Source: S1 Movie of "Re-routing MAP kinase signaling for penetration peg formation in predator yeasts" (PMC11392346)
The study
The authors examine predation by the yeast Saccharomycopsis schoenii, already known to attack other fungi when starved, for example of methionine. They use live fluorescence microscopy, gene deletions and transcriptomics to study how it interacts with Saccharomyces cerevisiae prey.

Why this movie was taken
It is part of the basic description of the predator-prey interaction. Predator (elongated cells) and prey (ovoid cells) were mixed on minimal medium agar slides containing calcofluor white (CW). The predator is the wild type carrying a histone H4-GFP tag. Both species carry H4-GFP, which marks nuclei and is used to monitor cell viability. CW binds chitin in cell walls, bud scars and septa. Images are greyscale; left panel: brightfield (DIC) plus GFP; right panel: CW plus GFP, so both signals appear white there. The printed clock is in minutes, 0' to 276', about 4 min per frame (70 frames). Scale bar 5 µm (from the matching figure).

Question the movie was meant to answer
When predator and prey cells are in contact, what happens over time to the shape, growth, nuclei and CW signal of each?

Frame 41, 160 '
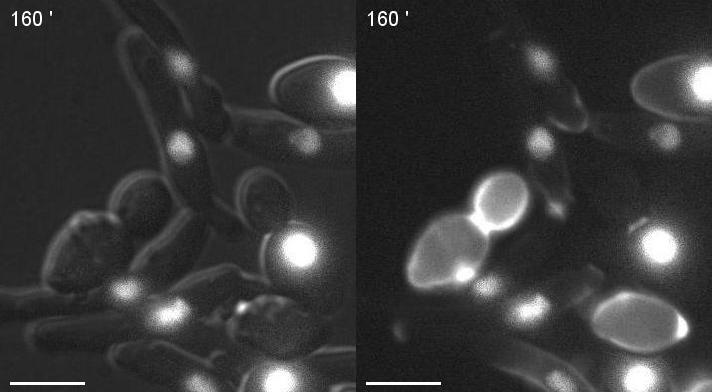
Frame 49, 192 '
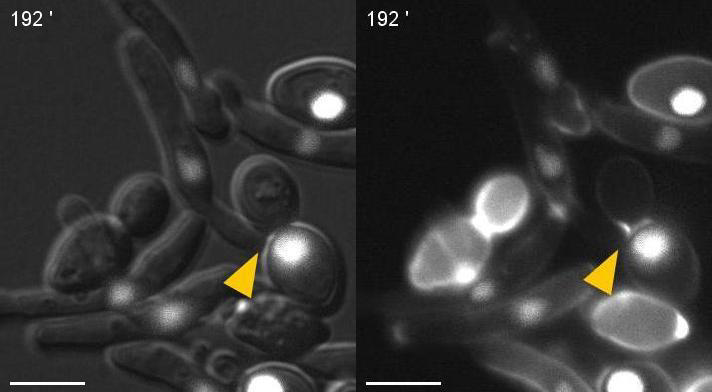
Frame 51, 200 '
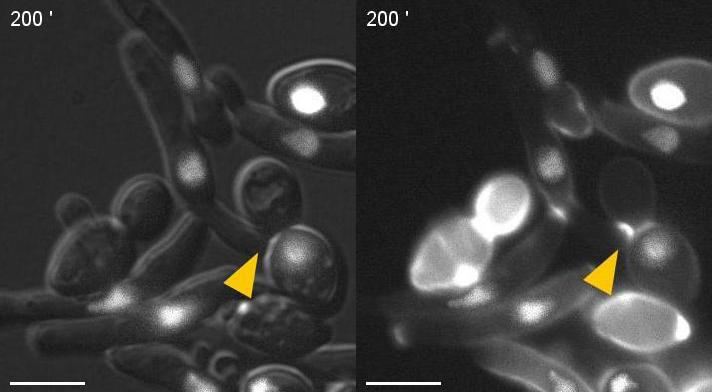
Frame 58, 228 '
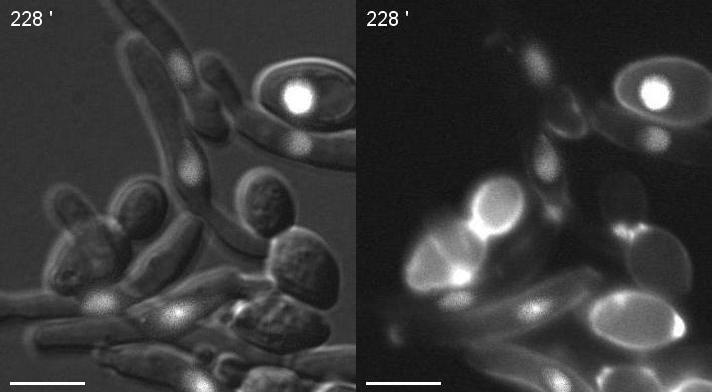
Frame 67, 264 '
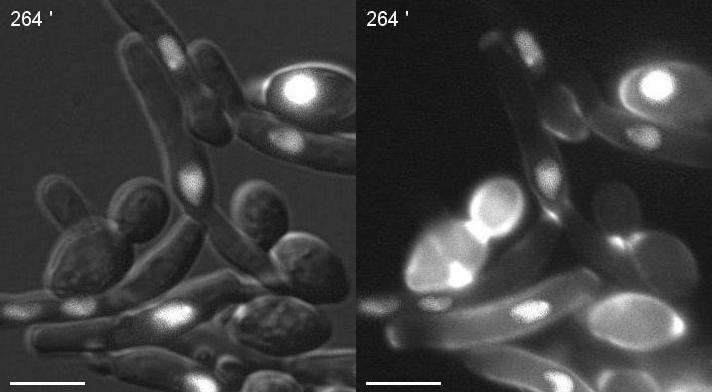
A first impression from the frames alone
A filament-like finger emerges from a prey carcass about two hours after the kill. Frames: the dead mother keeps a smooth outline until about 156'. A bump appears at 160', becomes a round knob by 168' and a finger of roughly 3-4 µm by the end. Its calcofluor is weak, like predator side walls, and no H4-GFP nucleus enters it. Inference: the predator may grow through the emptied prey and exit on the far side, using the corpse as a corridor as well as a meal. The background describes attack from outside and does not mention through-growth. A predator growing beneath the carcass would look similar in one focal plane.

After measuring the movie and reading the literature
Finger beside dead prey is probably a neighbouring predator
In one of seven killed yeast cells followed, a finger-like cell grew out from the edge of the corpse; the authors state that it is a predator cell growing underneath, and the images fit this better than a feeding peg growing through, without proving it.

What cannot be settled comes first: these are two-dimensional images with no predator-only marker of the cytoplasm, and I could not trace the tube to its parent cell. A claim of growth through or under the prey therefore stays an inference, about one event.

The finger itself is real. The first killed prey keeps a smooth outline until 156', shows a bump at 160', then a tube whose tip advances almost linearly, at 0.029 µm/min to about 3.4 µm. Drift cannot produce it. It barely stains above background, and no nucleus was seen in it.

The calcofluor panel holds something that at first favours the reader. Two weak lines cross the carcass from near the bright peg to the finger base, absent in the average of frames 30-36, faint from about frame 41, clear from frame 49. So the tube overlaps the carcass in projection.

Focus wandered between frames, which gives a test. If the tube ran in the mid-plane from the peg, its lines should sharpen with the peg and rim. They do the opposite: -0.70 with rim sharpness, unchanged by detrending, and -0.68 with peg sharpness, while the bud's rim follows the carcass rim at +0.65. The lines sit at another depth. By eye, the rim also crosses the finger base unbroken. Both fit a predator wedged beneath. Against this reading, a tube along the lower inner wall would also be out of plane, the lines converge on the peg, and the finger's two walls give opposite focus signs (-0.65, +0.49), so I cannot show that finger and lines share a depth.

An outgrowth was seen in 1 of 7 killed prey mothers: 1 of 3 here, 0 of 3 in S2, 0 of 1 in S3. One was followed too briefly, so the fair count is 1 of 6. A rare event is not excluded by so few. S4 and S5 show no kills and cannot test it.

The source paper settles novelty. The Fig 2 legend says of this very prey that a predator grew underneath it, was not involved in its predation and was not further growth of the peg; Fig 2D shows the finger. The text adds that pegs are terminal, with no outgrowth and no nucleus in 29 events. Two related papers, read in passages, report no through-growth.

The observation is confirmed; through-growth is not supported, and the authors had already seen and explained the finger. I leave about 13% for through-growth, which a z-stack would decide.

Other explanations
(a) The peg grows through the emptied prey and exits: about 15%. For: lines converge on the peg; a continuous tube in projection; finger wall sharpness does not consistently match the lines. Against: lines out of plane with peg and rim, rim apparently unbroken, 0 of 5 other carcasses followed long enough, no nucleus in the finger, authors' statement and 29 followed events without outgrowth. (b) A lateral branch of the same killer cell, leaving beside the peg and passing under the prey: inside the 78%; not separable here from an unrelated predator, although the authors say the cell was not involved. (c) Late bud of the prey: about 3%; prey nuclear signal was gone by about 48', over 100 min earlier. (d) Swelling or rupture of the carcass: about 3%; steady elongation with parallel walls argues against it. (e) Drift, refocus or splice artefact: under 1% for the finger; refocus does explain the sudden brightening of the inner lines.

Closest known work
Nearest: PMC11392346 (source, opened): the same event, assigned to a predator growing underneath, with peg outgrowth rejected. Nothing is left as new except the inner calcofluor lines and the focus test, which are supporting detail. PMC6508603 (opened, passages only): prey shrink and lose H4-GFP, pegs small and haustoria-like; no through-growth in those passages. PMC13608737 (review, opened, passages only): pegs breach and kill prey; no peg outgrowth of S. schoenii there; invasive hyphae in dead tissue listed as a general necrotroph trait. PMC9225460 (Clonostachys on Botrytis) and PMC7468521 (Aspergillus leaving epithelial cells): search abstracts only, not opened; invasive growth in other fungi.

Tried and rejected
Tracing the inner tube to the lower right beyond the peg: lost in peg and nucleus glare. Tip progress inside the carcass before 160' in kymographs: streaks mixed with carcass movement, not usable. Texture in a box outside the carcass did not isolate onset because the rim entered the box. Finger sharpness in a box (-0.95 with the lines) was replaced by wall-by-wall profiles, which disagree with each other (-0.65 left, +0.49 right); this counts against a simple reading of the focus test. The right inner line was not measured reliably by the peak search, which ran into the bright rim and bud neck. Internal partitions in one S2 carcass appear in brightfield but show no matching inner calcofluor lines.

